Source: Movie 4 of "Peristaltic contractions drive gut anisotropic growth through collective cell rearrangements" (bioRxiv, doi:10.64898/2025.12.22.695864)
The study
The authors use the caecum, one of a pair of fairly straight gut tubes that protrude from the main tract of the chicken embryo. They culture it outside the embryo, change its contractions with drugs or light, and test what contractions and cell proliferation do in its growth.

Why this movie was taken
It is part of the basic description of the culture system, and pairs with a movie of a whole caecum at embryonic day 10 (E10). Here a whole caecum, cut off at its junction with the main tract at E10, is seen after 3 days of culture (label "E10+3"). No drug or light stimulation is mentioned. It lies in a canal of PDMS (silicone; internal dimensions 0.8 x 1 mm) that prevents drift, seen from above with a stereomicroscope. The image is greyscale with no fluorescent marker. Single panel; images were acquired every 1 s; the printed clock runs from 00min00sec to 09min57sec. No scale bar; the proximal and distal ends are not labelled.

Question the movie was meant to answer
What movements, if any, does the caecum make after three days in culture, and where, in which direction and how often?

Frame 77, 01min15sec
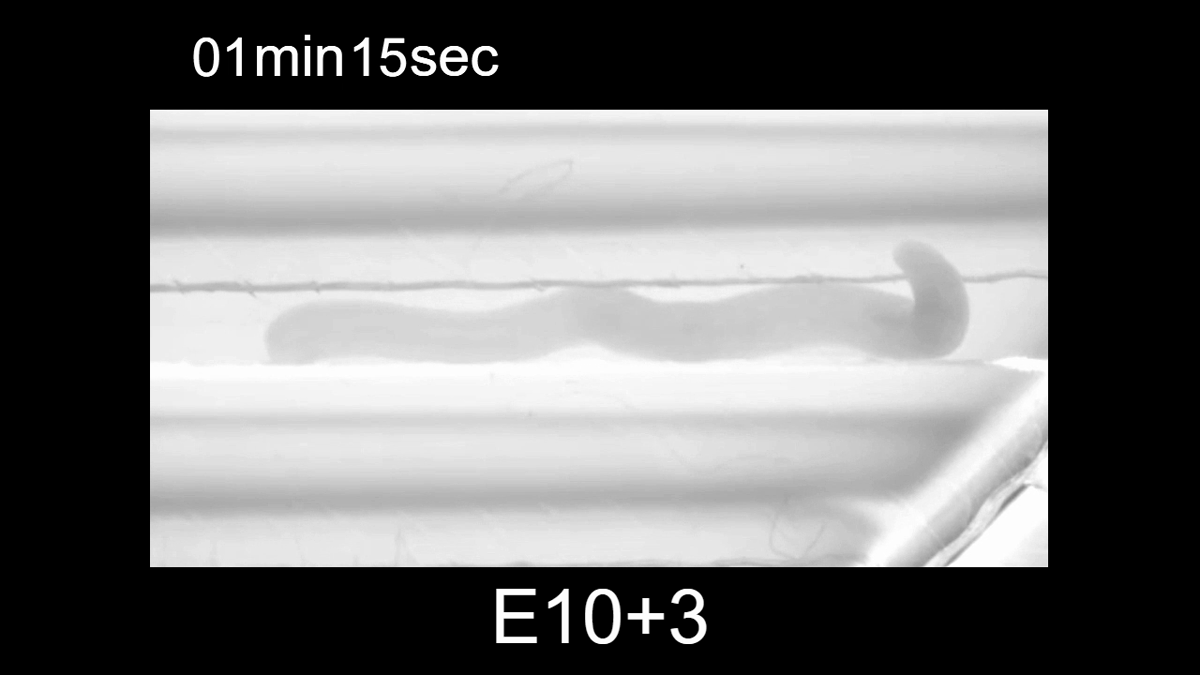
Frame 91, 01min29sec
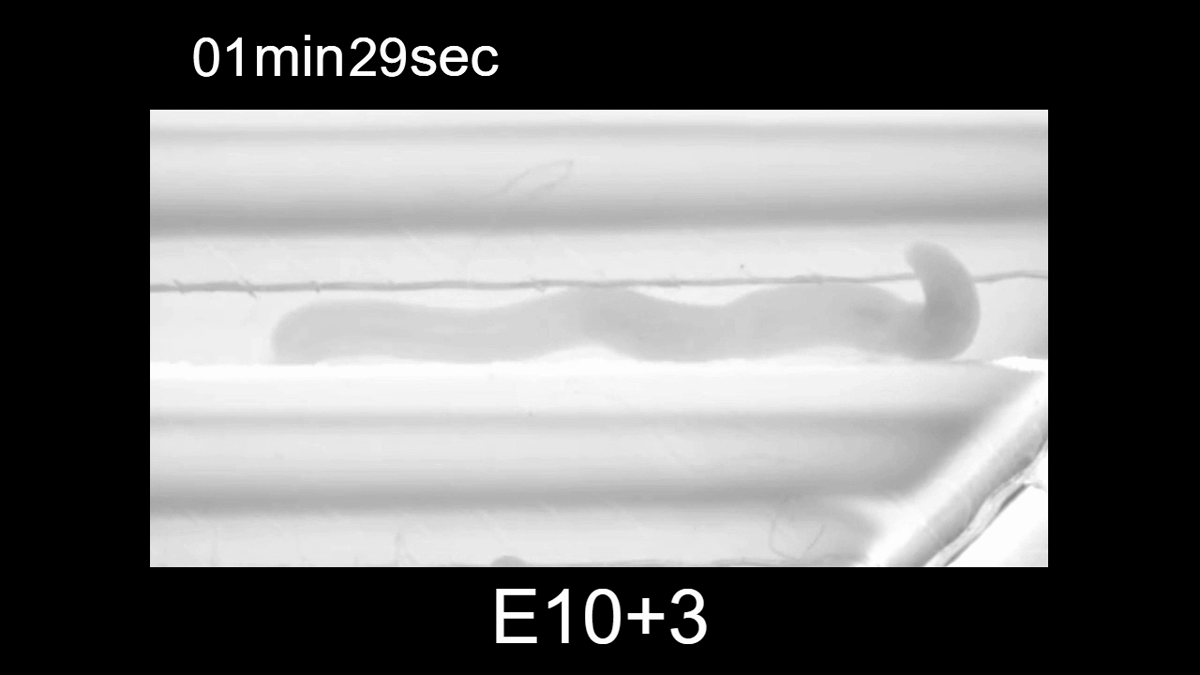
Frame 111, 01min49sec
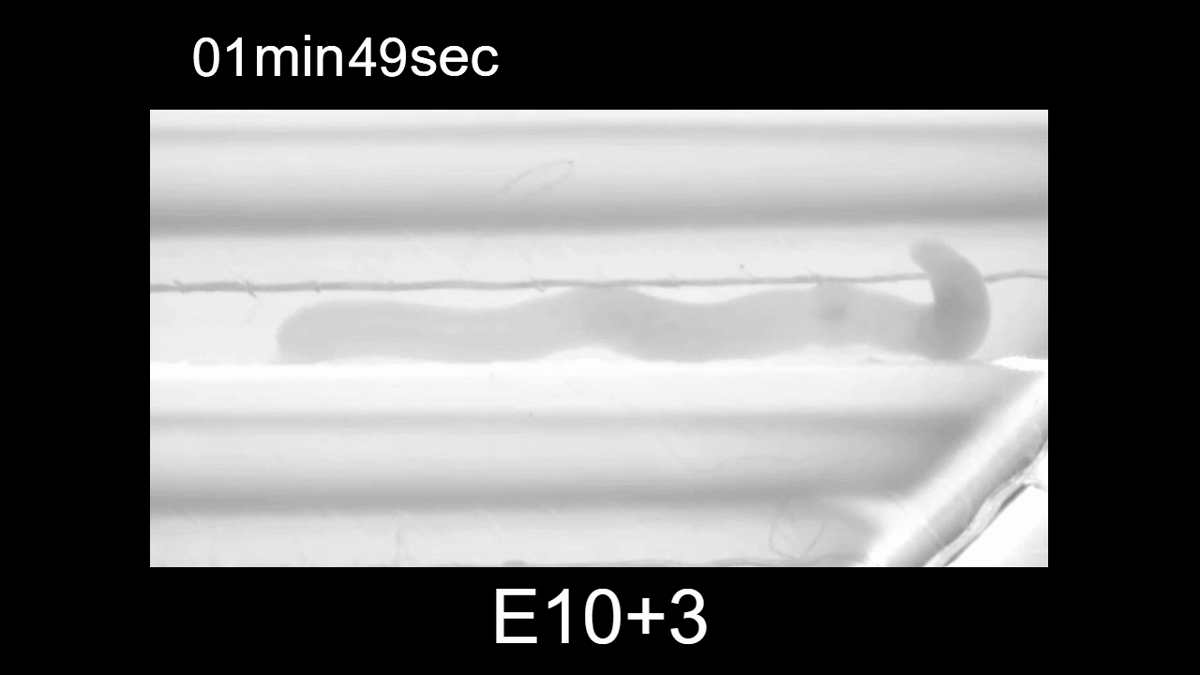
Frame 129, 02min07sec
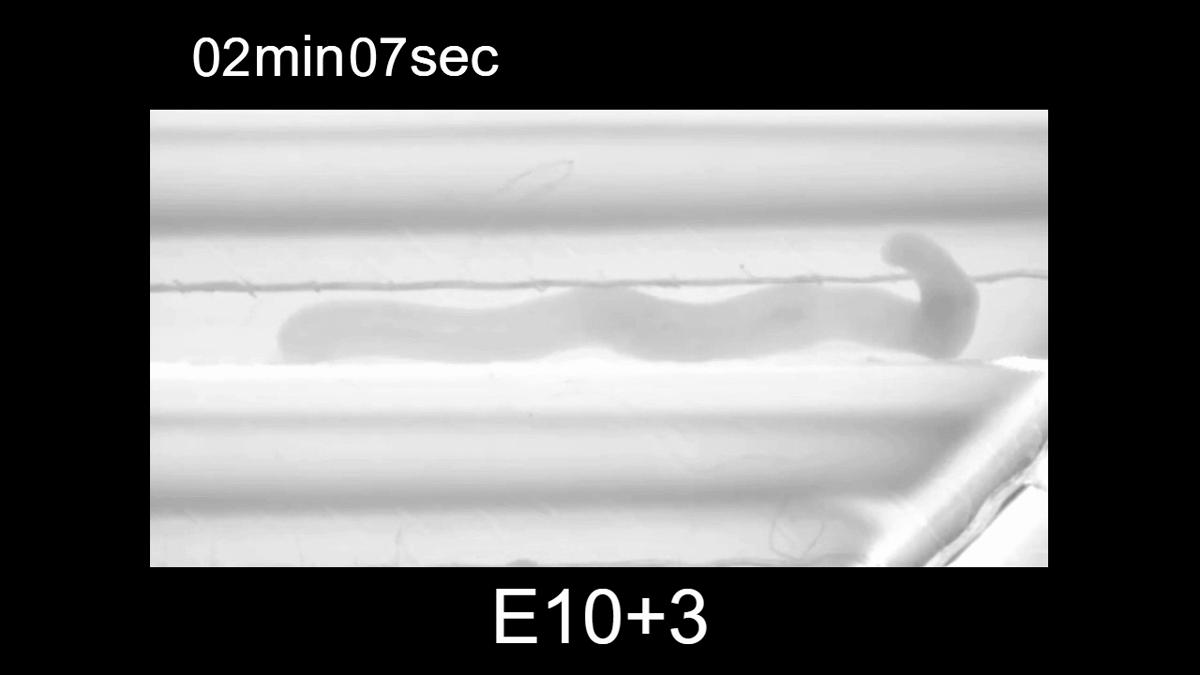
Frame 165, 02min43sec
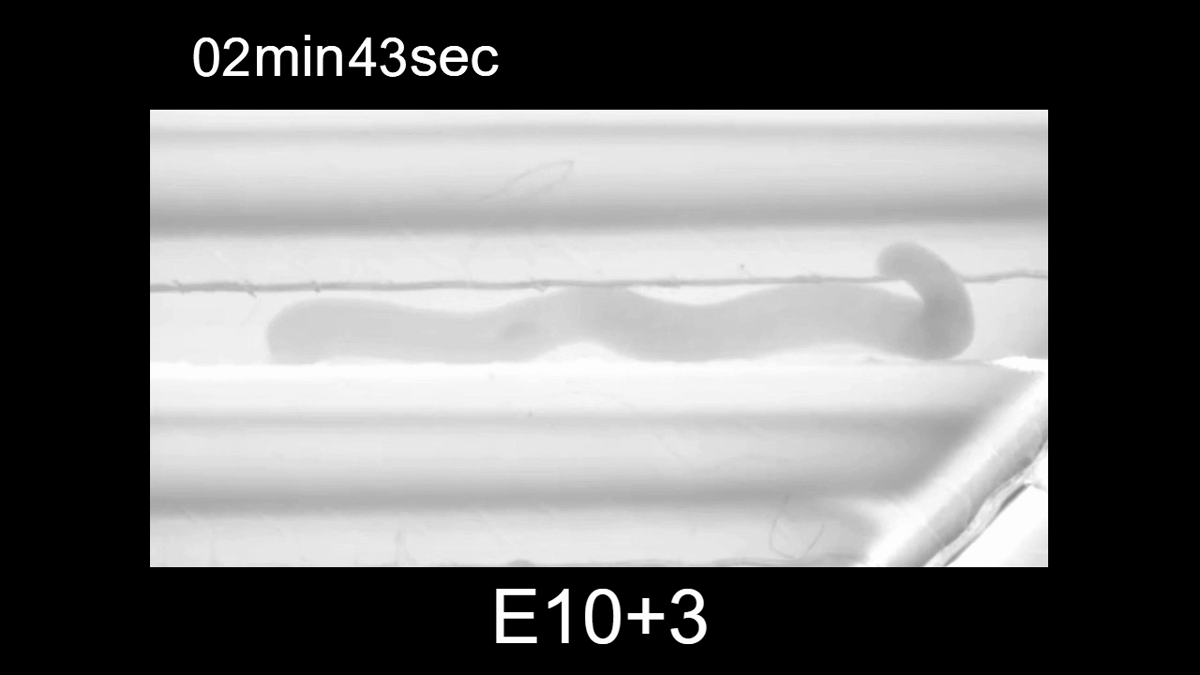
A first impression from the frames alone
Contraction waves change speed about fourfold at one fixed place, in both directions. Seen: slim wall rings run at roughly a third of a tube width per second in the straight half and at about a tenth or less in the hooked half. The wave that crosses near 2:38 speeds up on leaving the hooked half. Waves entering it near 1:14, 6:27 and 8:23 slow down. The site and the fast and slow sides stay the same in either direction, so fatigue or decay of a wave does not fit. Inference: the two halves of this one tube differ in muscle coupling, excitability or wall architecture, with a boundary between them. This could be a proximal-distal difference, but the ends are unlabelled. The background does not predict it.

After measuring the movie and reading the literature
Gut waves run slower in the caecum's tip half
In one cultured chick caecum, all eight contraction waves that could be followed ran roughly three to five times slower in the distal half than in the proximal half, whichever way they were going, and changed speed over a stretch just beyond the border between the halves.

Not tested first: whether this holds in other three-day cultures (one movie measured), whether it is two-way at other ages, and what causes it.

Contraction waves in this cultured chick caecum do not travel at one speed. I straightened the tube along its curved midline and tracked eight waves in Movie 4. In the left half the contraction moves at about 23-25 px/s, one third of a tube width per second; in the right half, short of the hook, at about 4.5 px/s. All eight are faster on the left, with two-line ratios of 2.9-5.4. Five go left to right and slow down; three go right to left and speed up. This rules out fatigue here: a tiring wave cannot accelerate over the same stretch. Curved path length disposes of simple foreshortening, and waves with and without a dark luminal mark slow alike.

The first reader was right about the size, the two directions and the fixed sides, but a single switching point is doubtful. The free break wanders from s=312 to 430 of 774 px; a break at the brightness border fits worse in six of eight waves and equally well in two. Intermediate speeds fill s=300-450. My tracker used bent guides, so the exact shape is soft.

Other movies agree in sense but are weaker. In the E10 caecum the three waves that cross all run towards the tip and slow about 1.4- to 3-fold; the main drop lies before the border, and no wave crosses the other way. In an attached E11 caecum, the three waves measured on both sides all speed up towards the main tract, but proximal speeds scatter widely and one bin is a tracking failure. The other E11 caecum gave distal speeds only, and E9 was not measured. Since E11 was uncultured, culture alone does not create the difference.

The paper's labels make the fast end proximal. Its Fig. 1f E10+3 kymograph, read by eye, shows lines steep distally and flat proximally, mainly in waves running from the tip; lines from the proximal end mostly end in collisions. Its events differ from the supplied movie. No passage found comments on speed.

The nearest paper, from the same group, describes thin and thick caecal portions, regional rhythms and vanishing waves, not speed by position; another compares speed by direction. What remains new is a measured, two-way speed profile in one caecum, an ordinary kind of regional difference.

Seen: speed depends on place, in one specimen, eight of eight waves. Inferred: that the wall differs in coupling, excitability or structure.

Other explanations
1. Wave decay or fatigue. For: P-to-D waves slow as they go. Against: 3 of 3 D-to-P waves in Movie 4 speed up, as do 3 of 3 measured on both sides in E11. Not excluded in E10, where no D-to-P wave crosses. About 0.03 for Movie 4.
2. Geometry (curved path, tilt). For: the tube is wavy and hooked. Against: curved path length used, hook excluded; a several-fold change needs an extreme tilt. About 0.02.
3. Luminal contents. For: a dark mark rides with W2 and W5 and stays where it stops. Against: W2 and W5 slow like the unmarked waves. About 0.03.
4. Tracker or display artefact. For: early tracker versions failed and the final one used guides. Against: the bend is visible in raw kymographs and in Fig. 1f. About 0.01 for the difference; larger for the exact shape.
5. Contact with the canal wall. For: the tube touches the wall. Against: the E10 caecum and an attached E11 caecum, lying differently, differ in the same sense. About 0.05.
6. A sharp boundary between two uniform halves (first reader). For: two of 8 waves fit a break at s=317 equally well. Against: intermediate speeds at s=300-450; later free break in the rest. About 0.15 as the true form.
7. Produced by 3 days of culture. For: smaller change at E10. Against: uncultured E11 shows a difference. Age and culture cannot be separated.

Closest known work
PMC11903454 (nearest; opened by search terms): same laboratory and organ. Describes a thin proximal and thick distal portion with a middle landmark, wave origins, latent rhythms, and E10 waves that vanish near distal-3. Same: regional differences along the caecum. Differs: rhythm and origin; the search for velocity found no speed by position. Left as new: the measured speed profile within one caecum and its independence of direction.
PMC8874353 (caecum section and much of the discussion read): compares caecal wave speed by direction, before and after separation (Suppl. Fig. S6C, not seen); no comparison by position in the text read.
PMC5319669 (opened by search terms): wave speeds by gut segment, 10-150 um/s overall, including E9 caeca; aboral and abanal waves equally fast.
PMC7757374 (abstract only): gastric slow-wave velocity and ICC loss; only a possible cause.

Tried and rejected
Energy-based tracker jumped between bright and dark bands. Trackers in checks had inverted polarity and followed the wrong edge. All were discarded; a check is the corrected version, checked by overlay. Edge-based tube width gave 65-83 px with no clear thin/thick step, because canal edges interfere, so I confirm only a brightness step, not a width difference. E11 lower caecum: no proximal speed. E9: not measured. No absolute speeds claimed (no scale bar). Not run: guide-free tracking, marked E10+3 replicates, calcium imaging, staining.

